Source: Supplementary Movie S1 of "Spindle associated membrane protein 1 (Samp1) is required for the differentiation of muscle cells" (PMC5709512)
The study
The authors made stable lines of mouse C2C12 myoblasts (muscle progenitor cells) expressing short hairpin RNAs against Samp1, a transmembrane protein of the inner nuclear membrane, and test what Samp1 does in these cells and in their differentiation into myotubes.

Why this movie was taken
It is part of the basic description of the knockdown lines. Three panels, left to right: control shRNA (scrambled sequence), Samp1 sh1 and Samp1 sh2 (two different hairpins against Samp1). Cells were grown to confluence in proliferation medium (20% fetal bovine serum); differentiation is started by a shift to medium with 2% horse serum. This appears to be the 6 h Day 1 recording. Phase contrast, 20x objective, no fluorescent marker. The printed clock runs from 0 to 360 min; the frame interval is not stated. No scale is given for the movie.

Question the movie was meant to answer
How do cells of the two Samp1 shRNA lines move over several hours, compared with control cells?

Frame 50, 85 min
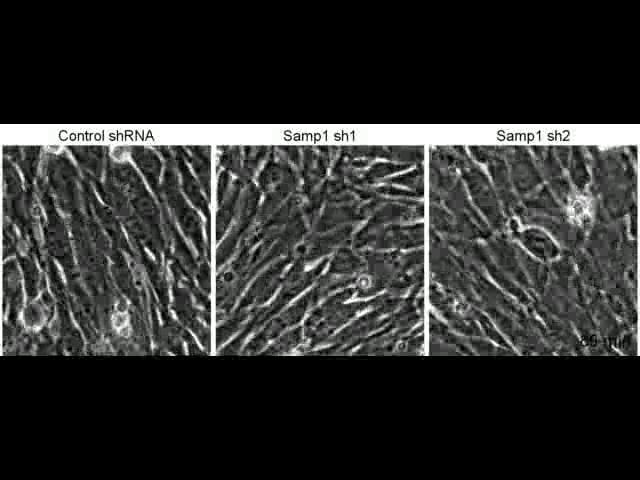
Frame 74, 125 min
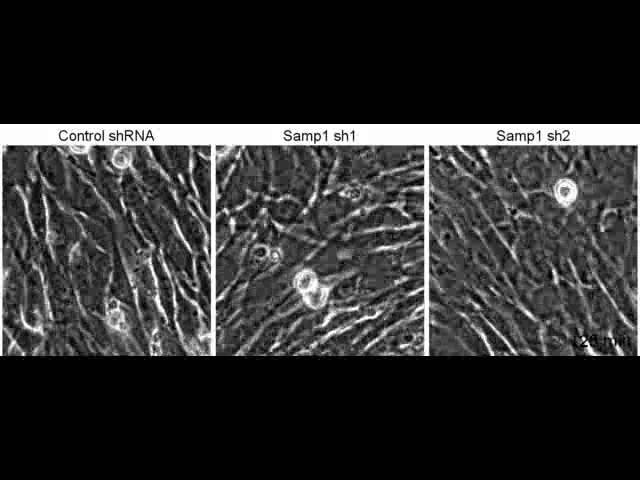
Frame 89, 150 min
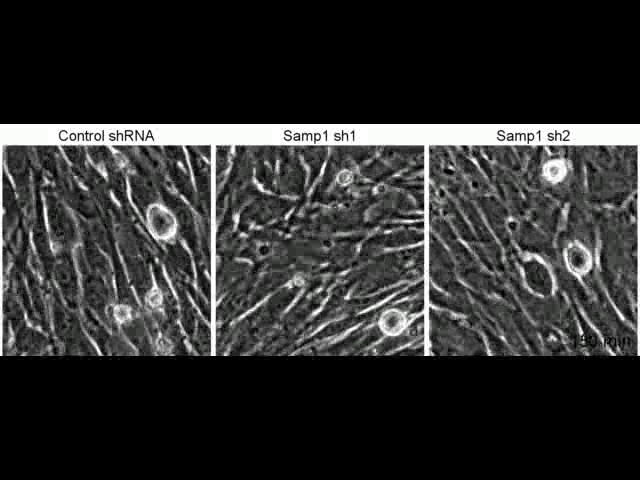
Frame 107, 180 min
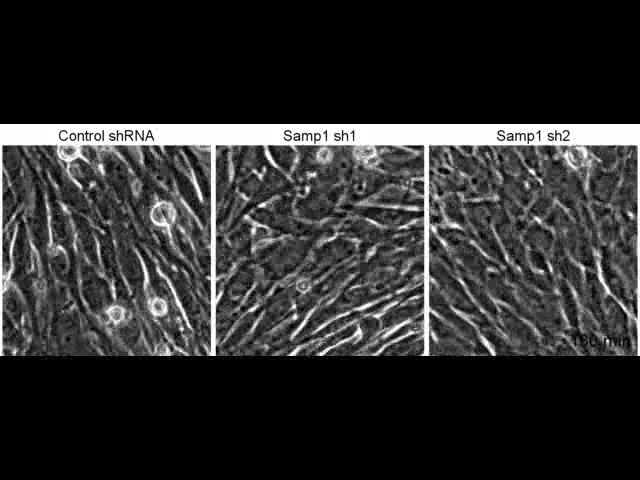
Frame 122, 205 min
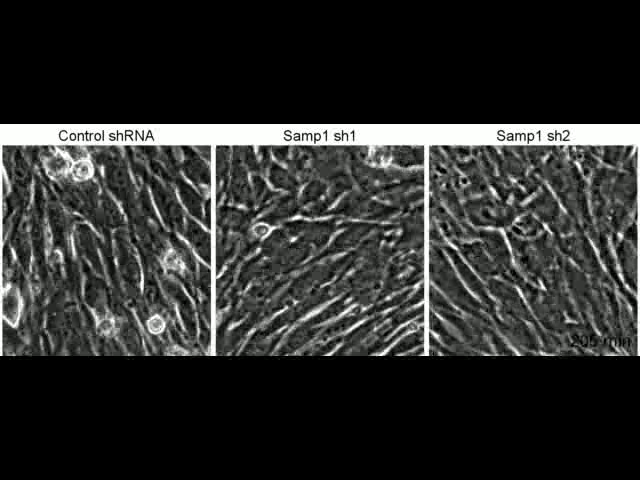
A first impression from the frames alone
Two routes into rounding may predict fate: smooth lens cells divide, granular or ragged cells do not. Seen: cells that lift a smooth, continuous margin into a lens or oval go on to become touching pairs. Examples are control and sh2 at 85-100 min, control at 140-160, sh1 at 145-165, two sh2 neighbours at 150-165, and the control lower-edge oval at 230-250. Cells that first become granular, beaded or ragged were not seen to divide. The granular control spindle of 245-260 min, once read as possibly mitotic, appears to stay round and undivided near the lower centre to the end. Known: mitotic rounding keeps a smooth, pressurised cortex, whereas apoptotic or detaching cells bleb and leave beaded strands. Inference: how a cell leaves the sheet could separate mitosis from detachment without a label, better than its final round shape, which repeatedly misled the notes. Identity through crowded clusters is uncertain and cases are few.

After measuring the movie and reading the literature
Dividing cells round smoothly; detaching cells look ragged
In this film of muscle precursor cells all 11 divisions whose start was visible began with a smooth-edged cell lifting from the sheet, and none of 14 cells that first turned grainy clearly divided, which fits the well-known contrast between dividing and dying or detaching cells but was scored without blinding or any death marker.

What could not be tested comes first: there is no death or chromosome marker, scoring was not blind, and the second film has no division. The claim that entry shape beats round shape was tested and not supported.

Myoblasts in a crowded sheet become round for different reasons. A cell entering mitosis draws in its margins and swells into a sphere; a dying or detaching cell contracts, blebs and leaves strands. The first reader proposed that the way a cell leaves the sheet tells which will follow, better than its final round shape.

The film holds 73 time points at 5-min spacing. Eleven divisions had a visible beginning: four in control, two in sh1, five in sh2. All 11 began with a smooth edge; about 10-25 minutes later one ring had become two, and at least one daughter flattened each time. Of 14 cells that first turned granular, none clearly divided. Three uncertain cases, all counted against the claim, make this 11 of 13 and 1 of 15.

At entry, ragged cells had more fine texture (20.2 against 11.6, AUC 0.95), but a texture threshold placed only 18 of 25 left-out cells correctly, and a wider window gave 0.84. Entry brightness did better (23 of 25). Once round, the groups separated as well or better: dividing cells are large dark-centred rings, the others smaller and bright in the middle (24 and 25 of 25). One measure, bright-spot count, favours entry (0.96 against 0.91), and the round frames were later for ragged cells, so the ranking is not firm. Smooth entry scores like untouched sheet: texture reports raggedness, not mitosis.

What does mislead is a touching pair taken alone, since loose cells aggregate: the disputed control spindle touches a neighbour at 275 min and parts at 280. And ragged does not always mean death: one sh1 cell seems to reattach.

The Day 2 film shows no clear division. The source paper uses the films for nuclear tracks and measures proliferation by BrdU (Figs 1 and 3, checks, show other experiments). The distinction is standard: label-free data sets define mitosis by rounding and doublets, death by blebbing and shrinkage, and a C2C12 data set has an 'Apoptotic/Mitotic' state because the two look alike.

Verdict: the association is real in these 25 cells and most likely reflects ordinary mitosis and ordinary detachment or death. Cause and forecasting value remain untested.

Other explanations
1. Selection or circular scoring sharpens the separation (35% that it matters materially). For: outcomes were known when cells were picked; late crowded control clusters hide divisions. Against: ragged cells in open areas (sh2 70 min, control 45 and 130 min) were followed long without division, and within control (4 against 8) and sh2 (5 against 5) the AUC stays 1.00.

2. Several ragged cells are floating cells landing or reattaching, not leaving the sheet (30%). For: some appear within one 5-min step; the control cell of 235 min is not at that place at 240; the sh1 cell of 215 seems to respread. Against: the control sheet empties as round cells accumulate.

3. Compression or focus makes the granularity (5%). Smooth and ragged cells coexist in the same frame and panel, as in sh2 at 85-100 min.

4. Entry shape carries information beyond round shape (10%). Not supported: round stage equals or beats entry on texture and brightness, though bright-spot count favours entry (0.96 against 0.91) and both are near ceiling.

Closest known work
Nearest: PMC10551030 (ALFI, opened): label-free DIC films at 5 or 7 min; mitosis by rounding, elongated ovals and doublets, death by membrane blebbing and shrinkage. Same distinction; human cells, DIC, not scored at first lifting in the passages read.

PMC11205186 (D-MAINS, opened): phase contrast; mitosis round with bright edge, apoptosis by blebbing and shrinking. Same criteria; HeLa cells.

PMC6233481 (opened): C2C12 phase-contrast films with a state 'Apoptotic/Mitotic' because the two look alike. Same cells and ambiguity; no entry-shape test in the passages read.

PMC6414815 (MitosisAnalyser, opened): finds the round cell, tracks back to onset and forward to fate; mitotic, apoptotic and flat classes at 93.3%.

PMC4807848 (opened): rapidly rounded cells, mitosis included, store surface in small bleb-like folds, so 'smooth' holds only at this resolution.

PMC7206035 (opened): apoptosis on day 1 of C2C12 differentiation by annexin V and active caspase-3.

Left as new: only the use of the first 5-min frame of lifting in a C2C12 sheet, untested here as a forecast.

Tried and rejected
- 'Touching pair' as sufficient for division: rejected; two control cells touch at 275 min and part at 280, and the pair of 265 never respreads.
- Entry shape as the better guide: not supported; not firmly refuted, since both are near ceiling and frames were not time-matched.
- Ring radius and recentred values for ragged cells: not used, because recentring moved to the bright centre (radius 0); repeated without it.
- sh2 granular cell at 310 as a dying daughter of the 295 division: identity not resolvable.
- Control lower-right cell at 105-130: cut by the edge, not scored.

